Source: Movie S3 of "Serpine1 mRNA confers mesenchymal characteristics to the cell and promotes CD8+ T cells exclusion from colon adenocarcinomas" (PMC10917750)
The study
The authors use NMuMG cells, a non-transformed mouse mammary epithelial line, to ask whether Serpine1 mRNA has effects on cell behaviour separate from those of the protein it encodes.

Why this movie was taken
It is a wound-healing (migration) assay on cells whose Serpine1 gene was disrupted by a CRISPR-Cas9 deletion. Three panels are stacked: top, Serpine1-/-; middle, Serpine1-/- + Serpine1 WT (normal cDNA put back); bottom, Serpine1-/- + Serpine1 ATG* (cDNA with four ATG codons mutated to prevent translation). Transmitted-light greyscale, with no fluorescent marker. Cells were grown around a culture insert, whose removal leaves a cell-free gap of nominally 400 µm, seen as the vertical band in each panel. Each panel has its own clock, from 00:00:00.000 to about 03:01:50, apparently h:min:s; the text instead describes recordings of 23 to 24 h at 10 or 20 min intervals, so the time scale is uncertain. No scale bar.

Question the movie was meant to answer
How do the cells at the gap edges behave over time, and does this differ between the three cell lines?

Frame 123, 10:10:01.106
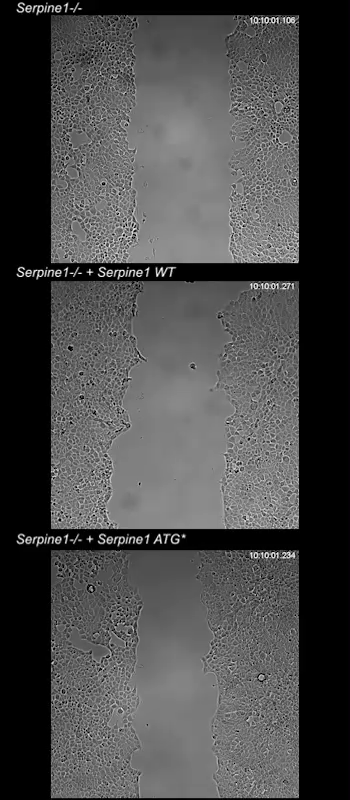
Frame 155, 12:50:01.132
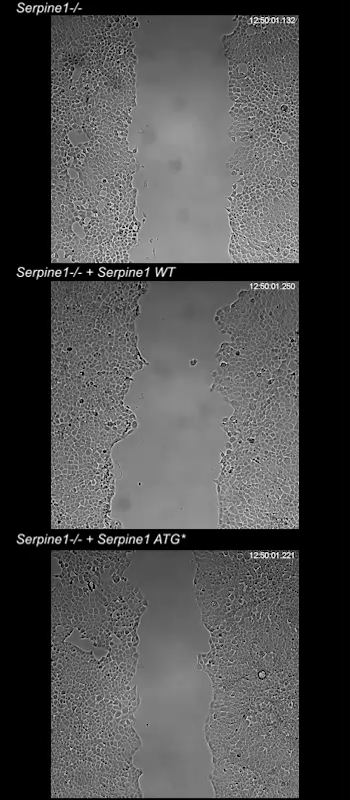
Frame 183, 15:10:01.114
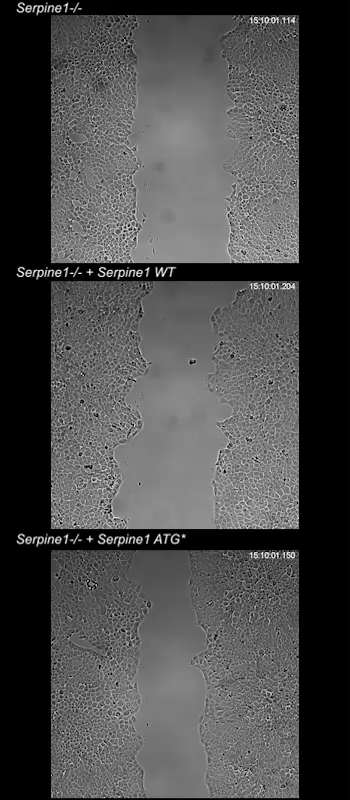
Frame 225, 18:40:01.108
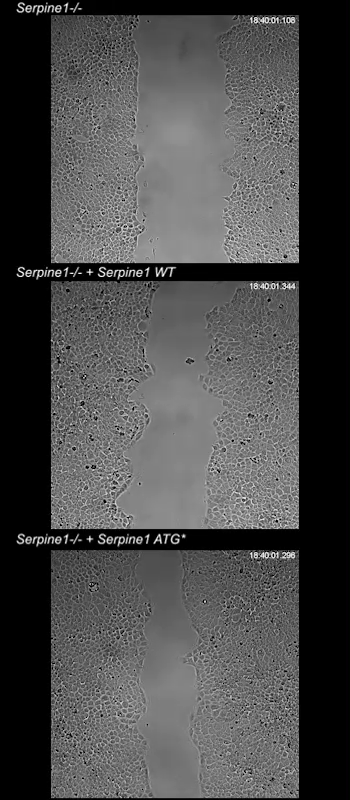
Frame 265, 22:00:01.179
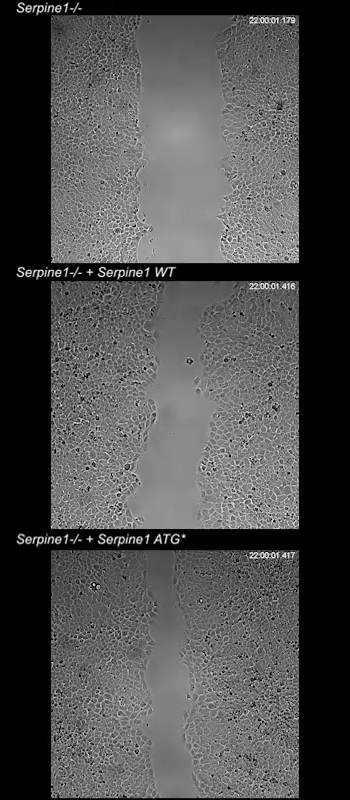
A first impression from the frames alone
Knockout cells close enclosed holes while the open border barely advances. Between about 10 and 20 h the knockout sheet fills its internal spaces, although the border facing the wide gap gains only around 10 µm on average over most of that time. Spreading and local closure are therefore retained. What seems deficient is sustained outward migration. In other epithelia, rim tension can help close small gaps whereas wide gaps need traction and follower recruitment; which mechanism acts here is inferred.

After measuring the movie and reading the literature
Small holes close, but no faster than borders
In one recording of mouse mammary cells lacking Serpine1, all six small holes followed in the sheet filled while the wide wound stayed open, but their rims moved no faster than the wound edge, so their small size is enough to explain it.

The test that would decide the first reader's idea, size-matched holes and straight edges in several fields of each line, cannot be run on this movie. What can be tested is whether knockout holes close faster than the knockout border moves. They do not.

Seen: 6 of 6 tracked holes in the knockout sheet closed, between 14 and 19 h, after changing little for ten hours. The wound stayed open. The border was not as static as stated: each edge moved about 6 px (nominally 27 um) from 10 to 20 h, and about 10 um is right only to 15 h.

A hole vanishes once its rim has moved by its half-width. These holes had inradii of 3 to 6 px at 10 h; each side of the wound had about 46 px to cross. After 10 h the rims moved at 0.44 px/h on average, 1.05 times the border in the same windows (bootstrap 0.86 to 1.28). Two of six rims were faster than the mean border, and all six lay inside its local variation. When holes are eroded at the measured border speed down to the size at which the tracker loses them, 5 of 6 close later than predicted. Small size is therefore enough, in this field.

The comparison between lines is less clear and partly goes against me. In the first ten hours rims were equally slow in knockout (n=6) and ATG* (n=3), although the ATG* border was about five times faster. Later the knockout rims ran at 0.37 of ATG* by means but 0.51 by medians, against 0.29 to 0.35 for borders; the bootstrap range, 0.23 to 0.61, includes the border values. So a deficit weighted towards the open border is possible. It is not evidence for preserved rim tension: in ATG* and WT it is the border that is fast, not the holes, and the two usable WT holes had slow rims too (0.13 and 0.28 px/h). Only holes in this one field per line were counted.

Untested: crawling, growth and tension, since there are no actin, force or cell-number data. The other movies show no clear holes by eye, and the second knockout recording closes much further (about 47% by 12 h).

The paper plots the slow border and its rescue for this movie (Fig. S6C-D), matching my traces, and does not analyse the holes. The nearest opened work, PMC4510701, already treats gap geometry with controlled shapes. What is left is a description of holes in this line and a weak lead about border selectivity. Low interest.

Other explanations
1. Serpine1 loss impairs open-border migration more than hole closure (about 20%). For: early rims match ATG* while borders do not; later median rim ratio 0.51 versus border 0.29-0.35. Against: early on neither line's holes really close; later rims are slower in knockout by every summary; the bootstrap range 0.23-0.61 includes the border ratio; only 3 ATG* holes, of other sizes and places. In ATG* and WT the excess is fast borders, not fast holes.
2. Rim tension (purse string) closes the holes (about 10% as main cause; untested). For: curvature speeds edges in engineered gaps (PMC4510701); D and H. Against: no boost over the border in 5 of 6; no actin or force data.
3. Growth or crowding fills holes and pushes both edges (about 35% as contributor, compatible with the main explanation). For: both speed up after 10 h and the sheet looks denser. Cell number not measured; Fig. S3 does not test the knockout.
4. Segmentation, focus or refraction (under 5%): holes narrow over hours by eye and at most thresholds. Occupied holes (under 10%): one right-hand site holds a round body.

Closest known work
PMC4510701, Gap geometry dictates epithelial closure efficiency (opened), nearest. Same: small curved gaps versus flat wide edges. Differs: engineered gaps, actin labels and inhibitors, and a real curvature dependence; here no speed gain at holes was found. Left as new: only a description of holes in this cell line and genotype.
PMC10917750 (source, opened): same movie and slow border; no hole analysis.
PMC13404738 (abstract only): growth-driven closure of large gaps; bears on the crowding rival.
PMC4309897 (abstract only): cables close non-adherent gaps; not tested here.
PMC13702368 (abstract only): SERPINE1 overexpression gives a migratory phenotype; no holes mentioned.

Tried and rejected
First segmentation counted the black margin as a hole and leaked into ATG* cells; replaced with per-hole tracking at 3x. Hole totals in a check miss small holes and were not used. WT_K and WT_M tracks are unreliable.
Withdrawn: my first draft said holes and border are slowed by the same factor (0.37 and 0.34). That rests on means; ATG_G (1.99 px/h) drives it, and medians and the early phase disagree.
Also withdrawn: 5 of 6 holes closing earlier than predicted. Holes are lost at about 2.4-2.7 px inradius; with that allowed for, 5 of 6 close later.
Against my reading: D and H rims faster than the border; WT holes J and L rims 0.13 and 0.28 px/h, so not faster than late knockout rims, though in earlier windows.
Not run: cell counts, actin, force, replicate fields, size-matched holes.

